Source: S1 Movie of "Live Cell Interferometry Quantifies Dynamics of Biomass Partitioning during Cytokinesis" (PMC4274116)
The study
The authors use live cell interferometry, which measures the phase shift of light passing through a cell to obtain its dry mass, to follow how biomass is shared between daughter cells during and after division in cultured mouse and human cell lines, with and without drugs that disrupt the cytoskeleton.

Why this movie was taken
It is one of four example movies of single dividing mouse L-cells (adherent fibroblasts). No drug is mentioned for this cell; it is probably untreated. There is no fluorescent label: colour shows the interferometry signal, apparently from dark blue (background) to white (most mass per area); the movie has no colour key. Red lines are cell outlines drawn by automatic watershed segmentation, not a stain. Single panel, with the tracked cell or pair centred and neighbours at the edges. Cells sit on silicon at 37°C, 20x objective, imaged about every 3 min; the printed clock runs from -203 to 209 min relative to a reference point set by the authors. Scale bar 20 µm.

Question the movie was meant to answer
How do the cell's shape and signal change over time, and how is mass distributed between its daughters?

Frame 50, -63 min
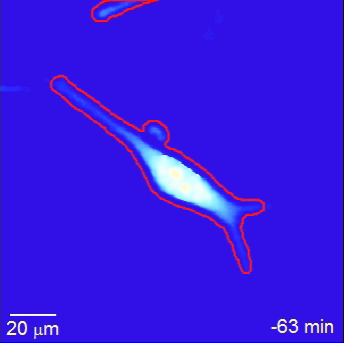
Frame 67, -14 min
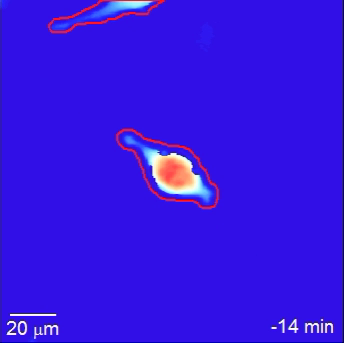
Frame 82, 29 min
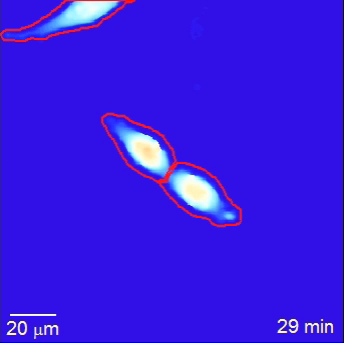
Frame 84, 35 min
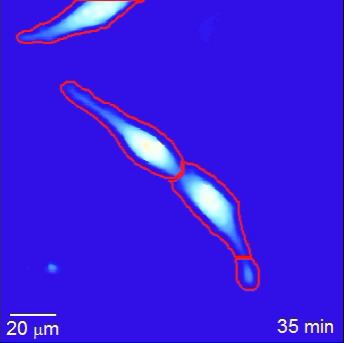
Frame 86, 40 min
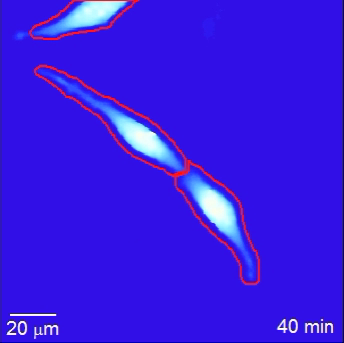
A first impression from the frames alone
Late side corner of the shorter daughter forms where the mother's side protrusion had its tip about 200 min earlier. Seen: before rounding, the mother held a side protrusion near the base of her short process, which was absorbed between about -29 and -17 min. From 183 min the shorter daughter puts out a lobe on that flank, which becomes a pointed corner by 203 min. Measured by eye against the faint stationary patch near the top neighbour, the corner at 203 min lies within roughly 3 to 5 µm of the mother's old tip. Established: retraction fibres can guide respreading soon after division. Inference: this return comes hours later, after cell and fibre are visibly gone, so a longer-lived mark may remain, such as left-behind integrin, membrane or remodelled matrix. Chance is possible because the daughter's body occupies the same area anyway and the reference patch is fuzzy.

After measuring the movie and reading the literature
Daughter protrusion returns near mother's old side tip
About three hours after division, a daughter fibroblast put out a side protrusion within a few micrometres of where its mother's side protrusion had ended, and one of the two other divisions that could be checked showed a similar return, but chance has not been ruled out.

The deciding tests are missing: no randomised comparison across many divisions and no label for a mark at the old tip. What follows supports a positional return, not a cause.

Before dividing, this L-cell carried a short side protrusion beside its lower process and drew it in as it rounded. About three hours after division the shorter daughter pushed out a lobe that became a corner. Was that the mother's old tip?

The display follows the cell, not the slide, while a faint patch wanders about 13 µm. Registered to that patch, the mother's tip lies near (272, 210), wandering several pixels. The daughter's edge was 13 µm away just before the event, 3.2 µm at 183 min and 2.5 µm at best. By the lobe's extreme point the match is looser, a median of about 4.7 µm and up to 8 µm. Averages show the old tip as bare background after rounding and again in frames 106-120, then touched by the lobe. So the reader's 3-5 µm is about right, but the body did not already cover the site. That the patch is fixed to the slide is assumed; registration did not steady the mother's tips.

A random lobe would come this close about 5-8% of the time, before allowing for choosing the case afterwards. S4 has stationary specks and registers better. Its mother held a thin side fibre; the site emptied, a dot appeared about 5 µm away and went, the site was empty again, and from about 190 min a fibre stood there with its tip a median 1.9 µm from the mother's. The random rate is 5-9%. Against this, S2 shows no clear return, S3 cannot be tested, another S4 fibre site was not clearly reused, and daughters also protruded elsewhere. The count is therefore the discovery case plus 1 of 2 other testable divisions.

The favoured account is that attachment sites leave something sticky that later protrusions catch on. The nearest paper shows daughters re-spreading along retraction fibres into the mother's footprint; others show long-lived footprints and tracks guiding cells. What I did not find in print, in eight searches, is one side tip reused hours later after visible material had gone. The source paper's Results do not discuss protrusion sites, and Fig. 2, which shows both cells, ends before either event.

Phase images clip low signal, so a thin fibre could be hidden. Chance remains about as likely as any memory of the site.

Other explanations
1. Chance, about 40%. A 25-px lobe placed at random on the S1 outline lands within 8-14 px of the old tip in 5-8% of positions; a 30-40-px fibre on S4's upper flanks lands within 12 px in 5-9%. FOR: post hoc choice, several tips and lobes per movie, S2 negative, and conditioning on the correct flank raises the S1 figure. AGAINST: S4 matches at 1.9 µm in an independent division. These rates are not corrected for selection.
2. A retraction fibre persisting below the display floor, so ordinary retraction-fibre memory, late; about 10%. FOR: low phase is clipped to background and faint fibres blink. AGAINST: nothing in S1 averages of frames 67-80 or S4 averages of frames 281-306, though a thin fibre may be undetectable.
3. A fixed substrate feature attracting both generations; about 5%. AGAINST: no speck at the S4 site in frames 145-165, before the mother's process reached it. Invisible chemistry cannot be excluded.
4. Registration artefact: in S1 the patch could be fixed to the optics rather than the slide, and tip scatter did not fall on registration. S4, with several small specks, does not depend on the patch.

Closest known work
NEAREST: PMC7614879 (opened, passages): retraction fibres act as memory and daughters re-spread along them into the mother's footprint. Same: daughters reuse the mother's sites. Left as new: a single side tip approached hours later, after an interval with no detectable material, in 2 divisions.
PMC8257581 (opened, passages): cells leave long-lived physicochemical footprints that guide later paths. Differs: migration of division-blocked MDCK cells on micropatterns.
PMC10431708 (opened, passages): fibroblasts leave β5-integrin-anchored membranous tracks, stable for days, to which other cells adhere. Differs: cancer cells on tracks of migrating fibroblasts, no division.
PMC10920918, PMC10225744, PMC10104879, PMC6122981 (search openings only): integrin adhesions and mitosis; not a test of this case.

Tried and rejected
Raw-coordinate comparison: rejected, the movie is re-centred on the cell. Left-edge faint line as a second S1 mark: position and identity ambiguous. Mother's process tips as anchors: they shorten and wander, and registration did not lower their scatter. Body-overlap explanation: rejected, the old tip lay outside the daughter until the lobe formed. Patch registration of frames 122-132 failed for most frames; distances there use interpolated shifts and are not relied on. S4 fibre detector: 17 of 49 frames in 259-307 gave a detection at (193.5, 133), the position of the separate dot, so that count is not evidence of a fibre. S2 as a replicate: a late daughter corner near (70, 125) is far from the mother's flank corner near (216, 155), by eye against a speck that moves only a few px.

